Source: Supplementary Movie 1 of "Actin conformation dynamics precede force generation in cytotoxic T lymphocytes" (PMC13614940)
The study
The authors express two fluorescent F-actin probes, both based on the actin-binding CH domain of utrophin, in primary mouse cytotoxic T lymphocytes (CTLs). They film the cells during migration and during contact with activating surfaces or target cells, and in other experiments measure the forces the cells exert.

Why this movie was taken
It is part of the first description of the probe pair in migrating CTLs. An OTI CTL (CD8+ T cell from a T-cell-receptor transgenic mouse), with no drug treatment, crawls on glass coated with the adhesion molecule ICAM-1. Yellow is eGFP-utrnWT, the wild-type probe; magenta is mApple-utrnLAM, a mutant (Q33A, T36A, K121A) with altered F-actin binding. Both come from one plasmid designed for equal expression. Single panel, merged colours; each frame is a maximum intensity projection of a spinning disc confocal stack. The printed clock (mm:ss) runs from 00:00 to 07:00 over 29 frames, about 15 s apart if evenly spaced. Scale bar 5 µm.

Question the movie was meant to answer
How are the two probes distributed in a CTL as it crawls, and does their distribution change over time?

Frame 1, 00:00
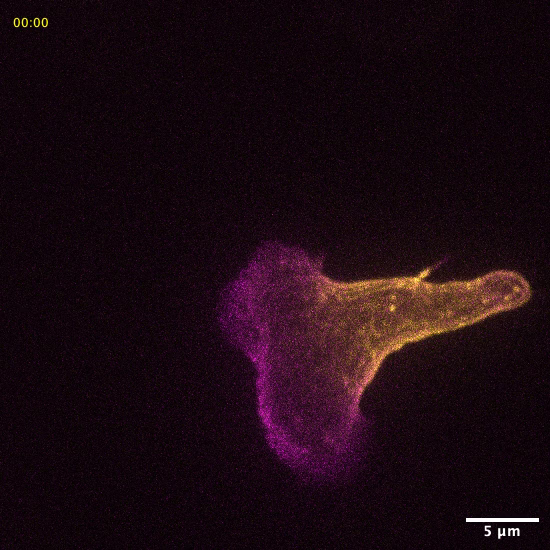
This cytotoxic T lymphocyte crawls by assembling actin at its front, while LFA-1 grips ICAM-1 on the glass and a myosin II-rich rear, the uropod, contracts and is drawn along. Branched filaments pushing a lamellipodium turn over within seconds to tens of seconds; cortical filaments farther back are generally older and more bundled or contracted. Both probes bind F-actin through the same utrophin domain, so with expression designed to be equal, differences between them should reflect which filaments each prefers rather than actin amount alone. In other cells, wild-type utrophin labels leading-edge networks poorly.

The cell is already polarised, and the probes divide along that axis. utrnLAM dominates the broad, two-lobed end, which is probably the front, with diffuse outer margins that suggest thin, ruffling protrusions. utrnWT dominates the narrow extension, probably the uropod, outlining its cortex and a few internal puncta, which could be actin patches or probe on vesicles. utrnLAM is also present there, so the separation is a graded bias. A thin spike on the uropod's side carries utrnWT at its base and utrnLAM toward its tip, perhaps repeating the split in miniature. Direction of travel, and whether the two lobes compete to lead, cannot be judged from one time point.

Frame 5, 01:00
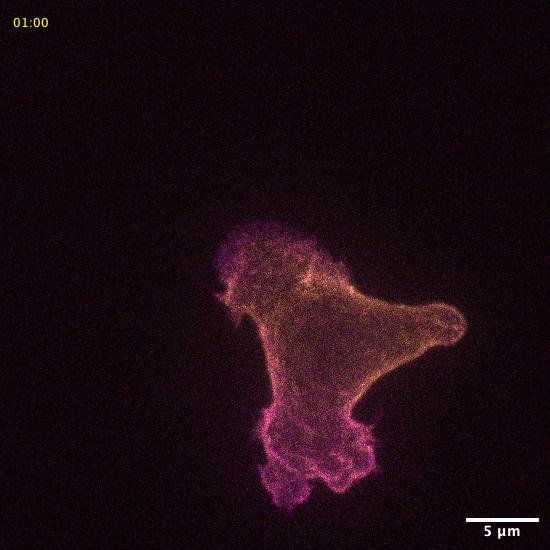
The T cell retracts its rear while two fronts pull apart, so it shortens along its original axis without choosing a leader. The narrow end withdraws about 4-5 µm toward the body in one minute and rounds at its tip, confirming it as the uropod; myosin II contraction and release of LFA-1 adhesions probably drive this. The upper lobe first breaks into small ruffles and spikes, then spreads a new utrnLAM-rich lamellipodium. The lower lobe extends, then becomes folded and notched. Between them the margin stops ruffling and turns smooth and concave, as expected of cortex under tension.

The probe split also weakens at both ends. utrnWT falls in the uropod, where its bright puncta disappear, while utrnLAM there hardly changes. utrnWT gains on utrnLAM in the older part of the upper lobe, along the concave margin and through the lower lobe, where the gain begins in the first 15-45 s, while that lobe is still spreading. The upper lobe's newest edge remains mostly utrnLAM. The cell's total signal from each probe stays steady, so utrnWT is redistributing rather than bleaching: probably freed utrnWT rebinds front actin whose state is already changing before either lobe collapses.

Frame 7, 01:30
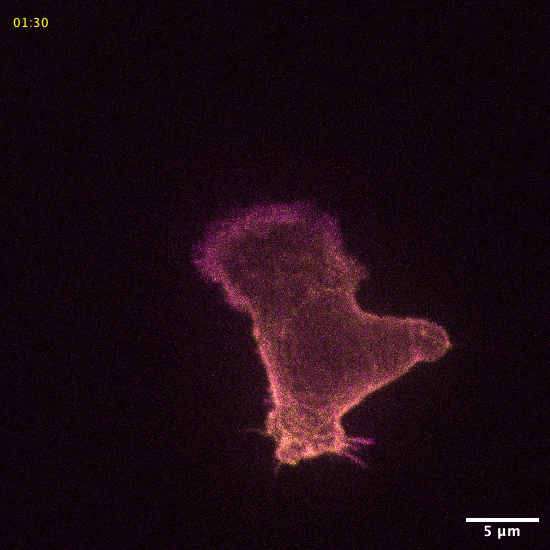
The T cell now settles the contest between its fronts: the upper lobe leads and the lower one collapses. The upper lobe first has an irregular edge, then fans into a smooth arc that advances 1-1.5 µm in 30 s, while the lower lobe shrinks back about 3 µm into a blunt, crumpled stub. The original uropod withdraws about another micrometre. Probably Rac-driven branched assembly has consolidated above, while RhoA and myosin II took over below; competition for actin or membrane tension could help enforce one winner.

The probes follow this switch. The upper lobe turns back toward utrnLAM as it resumes spreading, whereas the stub continues its shift, from about half as much utrnWT as utrnLAM to parity. Because that shift began while the lower lobe was still extending and only speeds up now, utrnWT gain is not simply a result of retraction; actin there probably changed state first and then compacted. Thickening could brighten both probes but would not change their ratio. The stub's utrnLAM-rich spikes end near its former margin, suggesting retraction fibres still held to ICAM-1, although filopodia remain possible.

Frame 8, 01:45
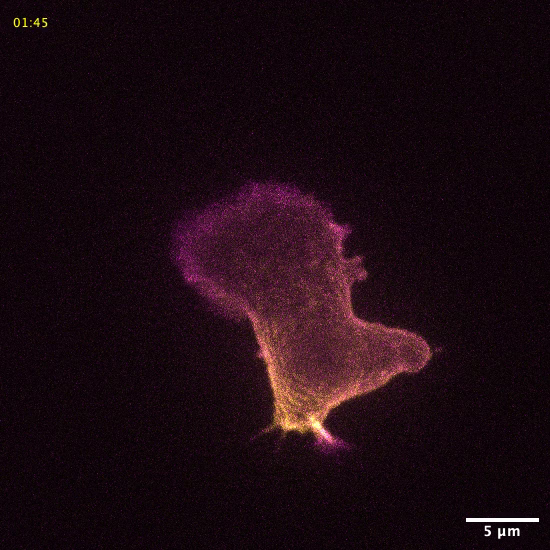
The T cell is rebuilding its front-rear axis, turning the failed lower front into a contractile rear opposite the winning lobe. That lobe advances about 1.5 µm in 15 s, faster than before, and its margin is a broader, utrnLAM-rich, utrnWT-poor zone, as expected if new branched actin outpaces ageing into cortex. The stub withdraws about 2 µm and narrows. Its cortex becomes strongly utrnWT-rich, while the original uropod retracts over 1 µm without regaining utrnWT.

Expression or eGFP bleaching cannot explain this local rise; utrnWT is probably rebinding actin that myosin II is compacting, bundling or straining. These possibilities remain inseparable here.

At one corner of the stub, a thick bundle rich in both probes spans ground the cell has just vacated and ends in a diffuse utrnLAM tuft. It is probably a retraction fibre under tension, still anchored to ICAM-1, with less compact or newly assembled actin at its tip. The earlier spikes may have gathered into it.

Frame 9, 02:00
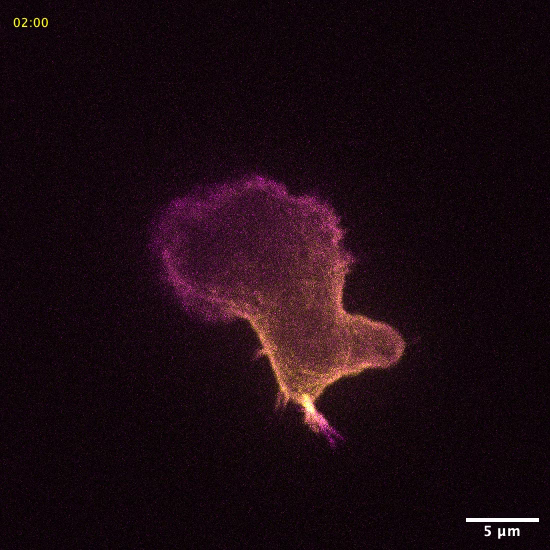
The T cell now drags a single dominant tether behind one leading lobe, as expected if its rear contracts faster than its adhesions release. The stub's cortex withdraws up to 2 µm in 15 s, but the thick fibre's tip moves less, so the fibre lengthens to about 4 µm. This supports a retraction fibre held to the glass, probably through LFA-1 and ICAM-1. The finer fibres at the other corner have shortened to stubs about 1 µm long, so their attachments are probably failing sooner.

Along the tether, the probes are ordered: utrnWT is strongest at the root, both mix midway, and utrnLAM alone marks the frayed tip. Since that tip is not advancing, utrnLAM does not simply report protrusion; probably it also labels sparse or less bundled filaments.

The front advances another 1.5 µm on one side, and utrnWT fades from most of the lobe while remaining along the neck and rear, so the gradient now follows the new axis. The old uropod shortens by nearly 2 µm, either being absorbed or being drawn up beside the new rear.

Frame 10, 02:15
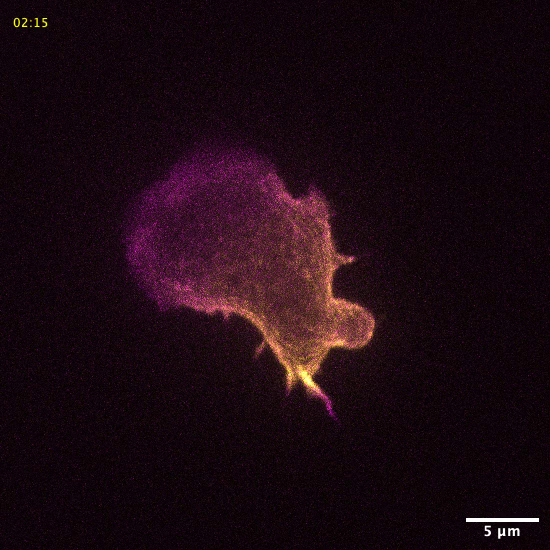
The T cell now moves as one polarised unit: the front advances about 2 µm in 15 s and the rear keeps pace. The tether's tip, which had lagged before, is drawn in by nearly 2 µm, about as far as its root, so the fibre barely lengthens. Its frayed tuft thins to a strand, suggesting that some of its LFA-1 contacts slipped or let go. A short second prong remains at the other corner, so some of the finer attachments there probably still hold.

The root shifts further toward utrnWT while the strand stays utrnLAM-rich, fitting actin compacting where myosin II pulls hardest. The lobe's flanks stop spreading and gain utrnWT, confining the utrnLAM-rich zone to the advancing fan. One flank draws in and leaves a spike, probably another retraction fibre.

The old uropod shortens by 2 µm into a round knob. Both probes line its cortex, arguing against a fresh, actin-poor bleb.

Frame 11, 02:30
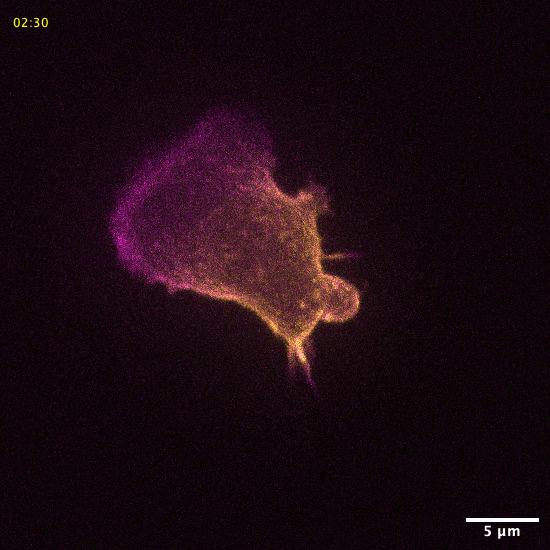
The T cell keeps gliding as one unit, now shedding its rear anchorage. The front advances up to 2 µm, while the tether's root moves about 2.5 µm and its tip slightly farther in the same general direction, so the fibre shortens. A tip moving that far suggests most of its LFA-1 grip has gone. The root, which had been gaining utrnWT, loses its intense signal and frays into thin strands ending in utrnLAM. This fits actin bundling or strain easing as the load falls, though simple disassembly would look similar.

The side spike gives the opposite case: its base withdraws nearly 1 µm while its far end stays out, so it lengthens to about 3 µm. This supports a retraction fibre, again with utrnWT near the base and utrnLAM at the tip.

utrnWT lines the straightened flanks as they stop ruffling, and utrnLAM still dominates the front. The old uropod's knob rides forward with the body at similar size, so it is being carried along rather than absorbed.

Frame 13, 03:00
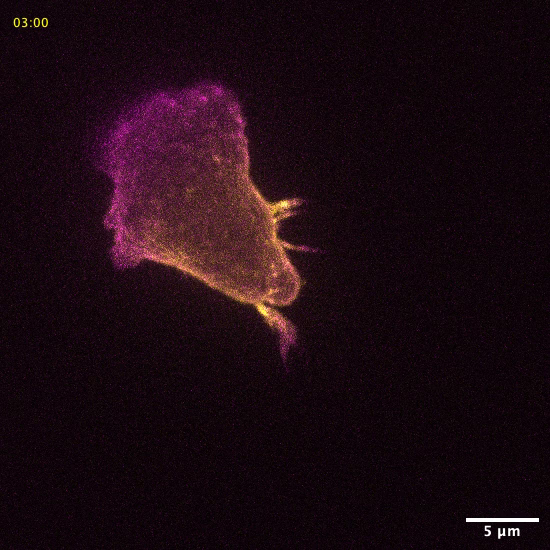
The T cell steers by protruding unevenly. The whole front first advances about 1 µm or more, then one shoulder keeps spreading, about 3 µm in 15 s, while the lower corner stalls and crumples into small ruffles. The opposite flank draws in about 1.5 µm, swinging the axis. utrnLAM dominates the spreading shoulder; utrnWT gains just behind the stalled margin, again alongside loss of protrusion, probably as actin compacts.

At the rear, the tether slides forward, then slows while its root withdraws about 2 µm. It lengthens to about 5 µm and intense utrnWT returns at the root, so some LFA-1 grip probably persists or has re-formed. Strain alone may not explain this: a flank ruffle collapses into two fibres with utrnWT-bright bases although their tips slide too, so bundling could suffice. The older side spike also slides, so its anchorage has weakened.

The old uropod's knob now nestles beside the tether root, still set off by a curved cortical boundary and still carried with the body. In other T cells on ICAM-1 the uropod points upward, off the surface, while the trailing edge touches it (PMC4136924); that could explain why this knob moves freely while the tether drags.

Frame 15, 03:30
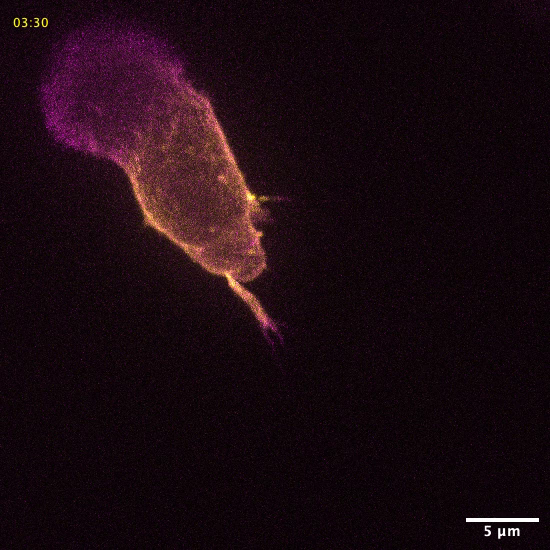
The T cell finishes its turn and keeps surging, stretching because its front outpaces its rear. The favoured shoulder becomes the whole front: it advances nearly 3 µm in the first 15 s and about 2.5 µm in the next, while the tether's root moves about 3 µm in total. The stalled corner collapses to a knob, then a slight bump on a utrnWT-lined flank. utrnWT now stops near the neck, beyond which the rounded lobe is mostly utrnLAM, as expected if new branched actin outruns ageing into cortex. Unbound utrnLAM could contribute, although its brighter rim suggests some F-actin binding.

At the rear, the older side spike bends, then shrinks to a nub, so it has probably let go. The tether stretches from about 5 to 5.5 µm in the first 15 s, then holds its length as its forked tip slides along with the root. Relative to utrnLAM, utrnWT at the root falls as the fibre stretches and does not recover, although the root remains utrnWT-rich. This further weakens tension as the sole explanation for utrnWT enrichment.

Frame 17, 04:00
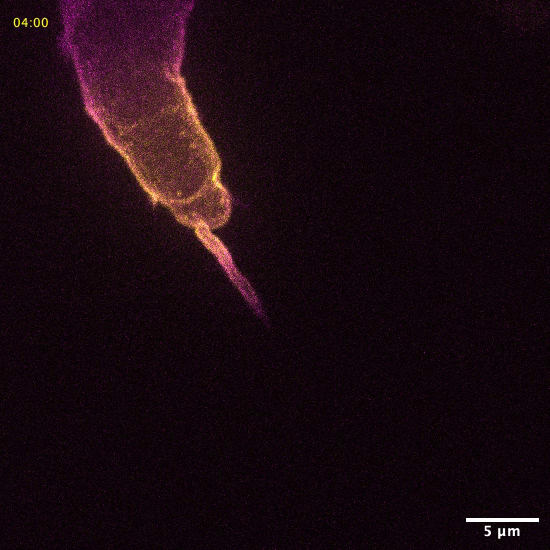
The T cell keeps gliding, but its tether grips again and stretches. The root moves about 2 µm in each 15 s step; the tip first slides about 1.3 µm, then about 0.5 µm, lengthening the fibre from about 5.5-6 to nearly 8 µm. Renewed or strengthened LFA-1 adhesion is likely, though trailing membrane could also be drawn out. utrnLAM briefly brightens at the root while utrnWT does not, then both fade there during the greatest stretch, leaving the distal half mostly utrnLAM. Tension alone therefore does not raise utrnWT; spreading the same actin over a longer fibre may dilute it.

The flank fibre's shaft fades to a faint utrnLAM strand, leaving a utrnWT-bright spot at its base that ends at a newly sharpened waist between body and rear knob, probably where cortex compacts. Curved utrnWT-rich boundaries now bracket the rear body, perhaps cortex bulging over the nucleus, though unlabelled. Ahead of them the flanks grade to utrnLAM, so the probe border travels with the body. The leading edge has left view, so its speed is unknown.

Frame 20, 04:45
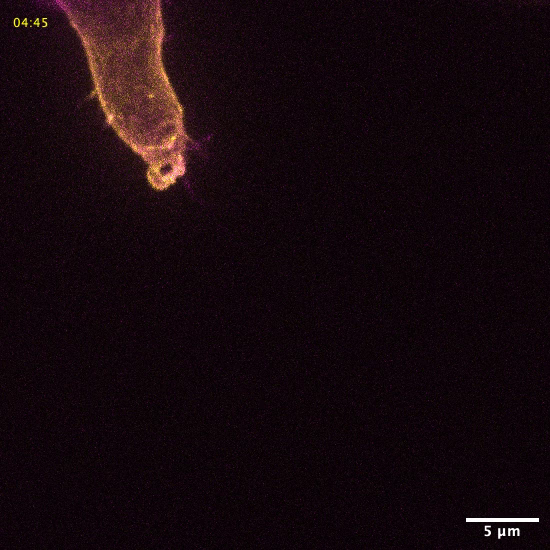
The T cell finally frees its rear and takes the long tether back into the body. The fibre first stretches to about 8.5 µm. Its tip then slides about 2 µm and its proximal half buckles, so that segment has gone slack before the collapse. Within the next 15 s the fibre becomes a loop about 2.5 µm across, probably because its last LFA-1 contacts failed and membrane tension or myosin II reeled it in.

The distal fibre was utrnLAM-rich, yet the loop is utrnWT-rich with one mixed patch. The shift comes mainly from utrnLAM, whose total signal falls by about a third, while utrnWT is nearly conserved and concentrated. As load has probably fallen, compaction or bundling that disfavours utrnLAM explains this better than strain. Losing the utrnLAM-rich tip by breakage could add to it, though no fragment is visible, and the loop may also include root cortex.

At the waist, the flank fibre is plain again, nearly 3 µm long with a utrnWT spot at its base and a utrnLAM tip. By the end only faint utrnLAM strands remain, while the body glides on at a similar pace.

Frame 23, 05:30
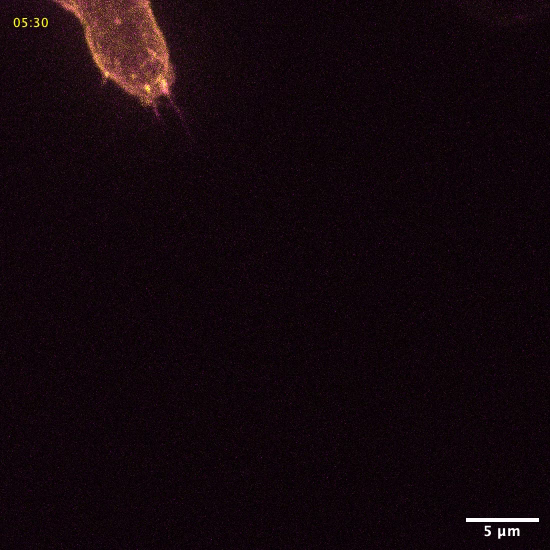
The T cell packs its freed tether into a dense remnant, then probably dismantles or absorbs it. The loop closes within 15 s into a compact, strongly utrnWT-rich mass, its mixed patch gone; the mass shrinks to a bead about 1 µm across, then is gone 15 s later. As the structure compacts from loop to mass, utrnWT becomes more intense while utrnLAM dims; piling up membrane and actin would brighten both, so filament state has probably changed. With no visible tether load, this strengthens compaction over external strain, though myosin II could still strain it internally. The small utrnWT spot left in the rear may be a remnant. No fragment remains outside, but shedding out of focus is possible.

The rear keeps gliding at about 5-8 µm/min and draws out fresh retraction fibres. A faint utrnLAM strand slides, then stretches to nearly 4 µm as its base outpaces its tip, suggesting partial LFA-1 grip. The curved utrnWT-rich boundary breaks into patches, and once the bead is gone the rear falls back to its usual, milder utrnWT bias, so only the extra enrichment was transient.

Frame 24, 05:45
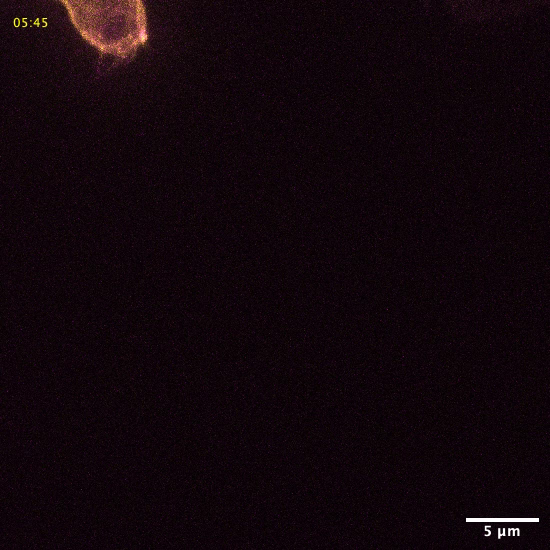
The T cell's rear speeds up once the last fibres give way. The rear advances about 3-4 µm in 15 s, well above its recent pace, and the nearly 4 µm utrnLAM strand is gone with no visible remnant on the vacated ground. Only a faint utrnLAM fringe, about 1-1.5 µm long, trails behind. The partial LFA-1 grip has therefore probably failed, letting myosin II and cortical tension pull in the rear. Release could have caused the jump, or a faster body could have broken the adhesions; these cannot be ordered here.

The tapered rear becomes a smooth, rounded cap with both probes along its cortex, and the bulge beside the old tether root is no longer distinct, so it has probably merged into this cap. The utrnWT-bright spots at its tip are also no longer distinct, so they were probably dispersed or absorbed, while one mixed spot at the flank may be the old strand's root. The cortex encloses a probe-poor oval, possibly an organelle or vacuole, like one seen there 15 s earlier.

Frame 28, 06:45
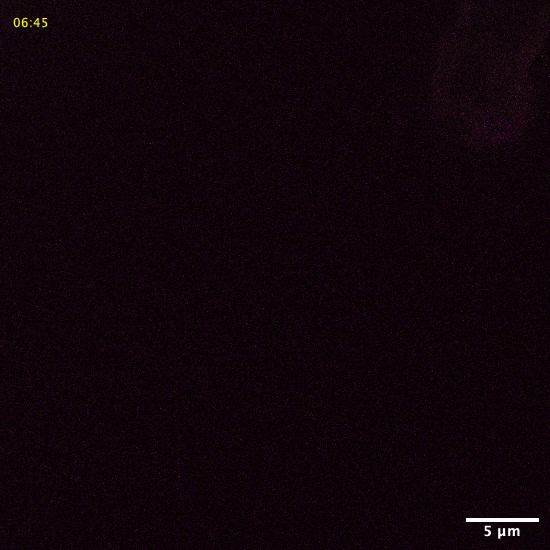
The filmed T cell glides out of view with its pace sustained, while a second, much dimmer cell crawls in front-first. The first cell's rear moves roughly 3 µm in each of two 15 s steps, dragging a utrnLAM strand 1.5-2 µm long. Its faster pace is therefore no brief recoil; the whole cell probably sped up once its adhesions let go.

The newcomer's front had hovered at the edge of the field since about 04:00, extending and withdrawing by 1-2 µm; now it commits. It accelerates from about 1.5 to 3.5 µm per 15 s, ending in a narrow, off-axis utrnLAM-rich tip. It then advances about 1 µm as the front broadens, rounds and swings back, probably as actin assembly is redistributed along its edge.

utrnLAM forms a crescent at this front, two to three times brighter than in the body by 06:30-06:45, whereas utrnWT is about even between them. The same bias in a dimmer cell, which probably expresses less probe, suggests that it belongs to migrating CTL actin rather than to one bright cell, although small differences are hard to read so near background.

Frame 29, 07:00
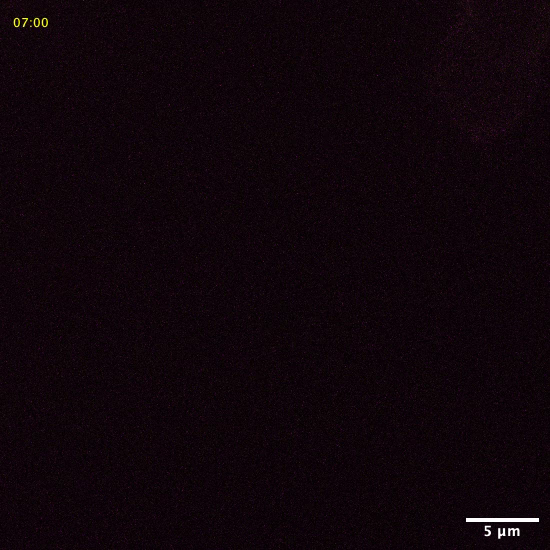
The newcomer's front pauses, and its utrnLAM crescent fades as forward progress stops. The tip, which had already slowed, makes no clear advance in these 15 s; it narrows slightly as the margin on one side slopes back, while the opposite flank spreads by roughly 0.5-1 µm. What remains of the crescent is a smaller, dimmer, more mixed patch. utrnLAM at the front falls by about half, whereas both probes dim by only about a fifth in the body, perhaps from a focus change. The shift is therefore mainly loss of utrnLAM without clear gain of utrnWT, so the branched network has probably thinned or disassembled faster than it was rebuilt, perhaps before turning into utrnWT-binding cortex. In so dim a cell this remains tentative.

Across the movie, utrnLAM tends to follow protruding fronts and sparse fibre tips, while utrnWT tends to mark cortex, fibre roots and collapsing structures. The bias shifts within 15-30 s, so it follows changing actin organisation. Purified versions of these probes respond differently to filaments altered by cofilin or stabilising drugs (PMC7688639), so filament conformation is a further candidate; these images cannot separate it from filament age, bundling and strain.

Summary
The T cell crawls by building actin at its front while it grips ICAM-1, probably through LFA-1, and draws its rear forward, probably by myosin II contraction. At 00:00 it has two competing front lobes and a long uropod. By 01:30-02:00 the upper lobe wins, and the losing lobe becomes a contractile rear dragging an adhesive tether; the old uropod shrinks to a knob that nestles beside the new rear by 03:00 and is carried there until about 05:30. One shoulder then out-protrudes the rest, turning the cell, and the front advances up to about 3 µm in 15 s (02:45-03:30) before leaving view. The tether slips, grips again and stretches to about 8.5 µm, then collapses into a loop around 04:45, packs into a dense bead and is gone by 05:30. The rear speeds up as its last fibre is lost (05:45). A dimmer cell that had hovered at the edge of the field enters late, and its utrnLAM-rich front fades as it pauses (07:00). Throughout, the two probes redistribute as actin protrudes, stalls and compacts.

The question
The movie answers clearly, for one cell, that the probes differ in distribution and that this changes over time. utrnLAM is biased to protruding fronts and fibre tips; utrnWT to flanks, rear cortex and fibre roots (00:00, 02:00, 03:00). The bias is graded and follows actin behaviour: the losing lobe's utrnWT share rises steadily from 00:00, while it still spreads, and overtakes utrnLAM by 01:45; the border later moves with the turning cell (03:00-03:30). The split is not constant: it is weakest around 01:15-01:30, when the axis is being rebuilt and the old uropod has lost its utrnWT excess. Total signal from each probe stays steady while the whole cell is in view, so this is redistribution rather than bleaching. The dim second cell shows the same front bias at 06:30-06:45. In other work utrnLAM was likewise enriched at neutrophil leading edges (PMC7688639). The merged projection gives no calibrated ratio, and filament age, bundling, strain or conformation cannot be separated as the cause.

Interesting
1. The tether is ordered along its length, with utrnWT at the root and utrnLAM at the tip, even when the tip lags far behind the front (02:00). utrnLAM therefore probably reports sparse or less bundled actin as well as protrusion. The pattern is certain; the cause is not. Swapping fluorophores and correlative electron microscopy would test it.

2. utrnWT falls at the root while the tether stretches (04:00), then dominates the collapsed loop and bead (04:45-05:15), where utrnLAM dims as the structure packs. This favours compaction that disfavours utrnLAM over external tension, with moderate confidence, because internal myosin strain remains possible. In the one companion cell shown with the myosin inhibitor para-nitroblebbistatin, the front is still utrnLAM-rich and the rear more mixed, so full myosin activity may not be needed for the front bias. Cutting tethers by laser, with and without the inhibitor, while measuring the probe ratio would help.

3. The losing lobe gains utrnWT before it retracts, so the change in actin may precede collapse. Slow utrnWT unbinding, with rearward flow carrying it from active edges, is a weak explanation: purified utrnWT and utrnLAM stay bound for similar times, about 1.1 and 1.3 s, and turn over similarly in cells (PMC7688639). Cofilin nearby lengthens binding of both, utrnLAM more strongly in that study, so cofilin-altered filaments near the front are a candidate. Tracking cofilin with both probes and acute Arp2/3 inhibition would test this.

